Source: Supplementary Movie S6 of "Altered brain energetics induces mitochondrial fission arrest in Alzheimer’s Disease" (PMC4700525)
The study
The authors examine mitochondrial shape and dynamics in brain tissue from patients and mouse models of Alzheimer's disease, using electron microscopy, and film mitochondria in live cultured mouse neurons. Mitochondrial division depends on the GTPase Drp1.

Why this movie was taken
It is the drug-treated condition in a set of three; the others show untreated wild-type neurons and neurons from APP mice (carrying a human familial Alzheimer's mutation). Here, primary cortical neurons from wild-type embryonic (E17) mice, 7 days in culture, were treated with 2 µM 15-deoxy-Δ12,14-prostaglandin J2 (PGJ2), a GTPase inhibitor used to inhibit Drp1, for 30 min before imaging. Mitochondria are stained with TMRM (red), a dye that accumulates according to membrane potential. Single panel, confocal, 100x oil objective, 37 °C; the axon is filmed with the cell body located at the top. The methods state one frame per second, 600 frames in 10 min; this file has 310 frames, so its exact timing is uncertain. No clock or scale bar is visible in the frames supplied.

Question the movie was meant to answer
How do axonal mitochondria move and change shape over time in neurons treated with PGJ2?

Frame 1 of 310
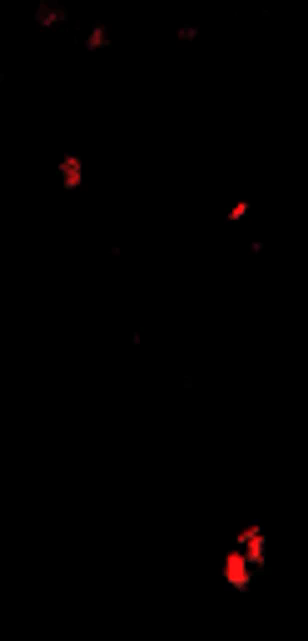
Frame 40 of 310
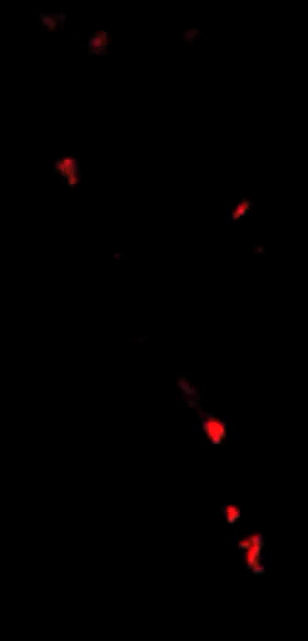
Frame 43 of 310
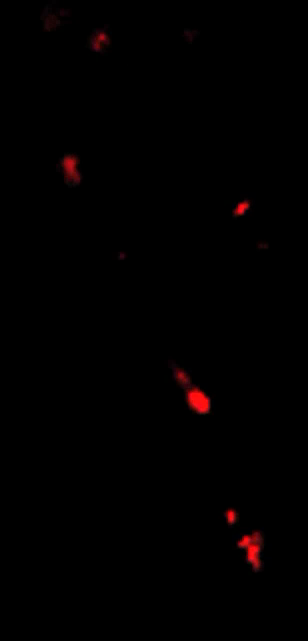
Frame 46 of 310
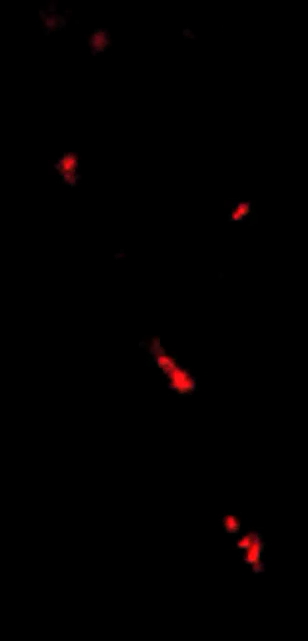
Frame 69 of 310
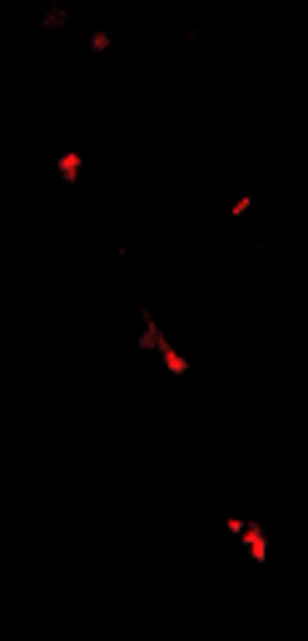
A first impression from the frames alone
The mobile mitochondrion stalls where faint, TMRM-positive puncta already sat, as if moving between docking sites. Seen: in early frames, before the mobile mitochondrion leaves the distal cluster, very faint puncta lie along its later path. One, visible in close-up at frames 1, 9, 27 and 36, lies close to where the front splays at 69 and where the body stalls until about 168. The notes do not discuss this punctum. A second is the punctum reached at 173-180, near which the rod pauses at 186-204. The last halt is beside the soma-side mitochondrion at 212-221. A still fainter speck (frames 1-27) lies near the front tip at 40, but it is barely above background. Inference: the puncta may be small parked mitochondria at varicosities or presynaptic sites, where tethers or local calcium/ATP signals stop mitochondria, or which the mobile one contacts and takes up. The forked front at 69 could then be contact with the first punctum, which is not seen after the body leaves. Simpler alternative: puncta and mobile organelle share one axon, so passing them is inevitable. Only the match of stalls to puncta is informative, and this is one organelle.

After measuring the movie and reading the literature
Moving mitochondrion halts beside faint spots along axon
In one drug-treated nerve fibre, a travelling mitochondrion made its halts on or beside faint spots that were there beforehand, but the match is only slightly better than chance, the spots' later loss is shared by spots it never touched, and mitochondria in two companion movies ran past spots or paused where none was visible.

The tests that could show docking (a synaptic marker, a potential-independent label, many axons) cannot be run on these files, and one test that could be run, the fate of untouched spots, came out against uptake. What follows is one organelle in one axon.

The first reader noticed faint spots on the axon before a bright mitochondrion travelled over them toward the cell body, and suggested movement between docking sites. The spots are real: 3 of 3 stand far above empty background before departure. The third, which the reader thought doubtful, is as clear as the first. A kymograph shows a dash past the most distal spot (P3), then halts. In the first the organelle spans the gap between P3 and P2; in the second it sits on P2; in the third on P1; the last is beside the soma-side mitochondrion. All four overlap or abut a resident, but only two are centred on a punctum.

The match is modest. Randomly placed puncta fit as closely about 1% of the time and randomly placed pauses about 7%; overlap alone arises in 5-16%. The tests are post hoc.

The companion movies weaken a strict docking rule. In the APP neuron 2 of 2 halts are beside parked mitochondria, a match that chance gives in 5-8% of trials, yet the rod ran past 3 of 5 residents without stopping. In the untreated neuron there is one clear pause where no spot was visible, although an injected spot of one grey level would have been detected. Residents are neither sufficient nor, in that case, necessary.

No punctum is seen after the organelle leaves, which suggests uptake. But 4 of 4 spots elsewhere in the field, never touched, are also lost by the last frames. P3 is the least easily dismissed, since 3 of 4 untouched spots were still visible when it was lost, but it had been fading before contact. P1 did brighten and become joined to the advancing body through thin beads at 169-178, yet this coincides with refocusing. In the APP movie 4 of 5 residents remained as separate spots after the rod passed. Contact is seen; fusion is untested.

The source paper uses the movie only for a persistent fission intermediate. Figure 6a shows several of the faint spots without marking them, and the supplement adds nothing. The nearest paper that I opened shows moving and stationary axonal mitochondria fusing and dividing in Drosophila; in cortical neurons about one contact in fourteen fuses. This is ordinary stop-and-go transport past residents, with the cause of the halts undecided.

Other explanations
1. Contact with, and fusion or sweeping up of, resident mitochondria causes the halts: about 30%. For: P1 brightens from about 0-20 to 255 grey over frames 168-174, first as a separate spot, then joined by thin beads; none of the 3 puncta is seen afterwards. Against: 4 of 4 untouched spots are also lost by the end; the P1 brightening overlaps a refocus (soma-side mitochondrion 11k to 46k over 171-174); in S5, 4 of 5 residents remain as separate spots after the rod passes and only 1 is lost.
2. Docking sites (boutons, tethers) holding both punctum and mover: about 20%. For: halts 2 and 3 within 5 px of P2 and P1. Against: halt 1 is 28-36 px from both neighbours; P3 and 3 of 5 S5 residents passed; a WT pause with no spot; no synaptic marker.
3. Physical obstruction by residents: about 10%; not separable from 1 here.
4. Separate question, loss of puncta by focus, bleaching or display threshold, not uptake: likely for all three on present evidence. Least secure for P3, because 3 of 4 untouched spots were still visible when it was lost.
5. Puncta as noise: under 3%.

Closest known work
Nearest: PMC4705540 (passages opened). In Drosophila larval motor axons 27 of 35 fusion/fission events were between stationary and moving mitochondria, and bleached stationary ones recovered abruptly as a mover passed. Same: movers meeting residents. Differs: organism, no Drp1 inhibitor, content exchange measured. What remains new is only a map of one mover's halts against faint pre-existing spots in one PGJ2-treated mouse axon.
PMC4798454 (opened): meeting abstract; in cultured cortical neurons 1 in 14 contacts ends in fusion. Argues against reading each contact as fusion.
PMC13131547 (passages opened): simulation of collisions and jams; no resident-site imaging.
PMC6579510 (abstract opening only): pauses, then persistence of direction, in zebrafish axons.
PMC4700525 (source, passages opened).
Syntaphilin docking and pausing at synapses are established knowledge; papers listed in checks were not opened.

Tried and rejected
Noise: rejected. Repeated frames: none exact. Drift: residents move a few px up to frame 172. Total intensity as a test of uptake: unusable because of saturation and focus change. Loss of 3 of 3 puncta as evidence of uptake: withdrawn after 4 of 4 untouched spots were found lost by 304-310. My earlier point that P1's absence is convincing because the soma-side mitochondrion was bright: withdrawn for the same reason. 'Each halt is on a punctum': rejected, 2 of 4. WT pause at x about 560: an injected-spot control shows that a spot of 1 grey or more would have been seen; a brief reversal near x about 634 also had no spot but was not counted as a pause.

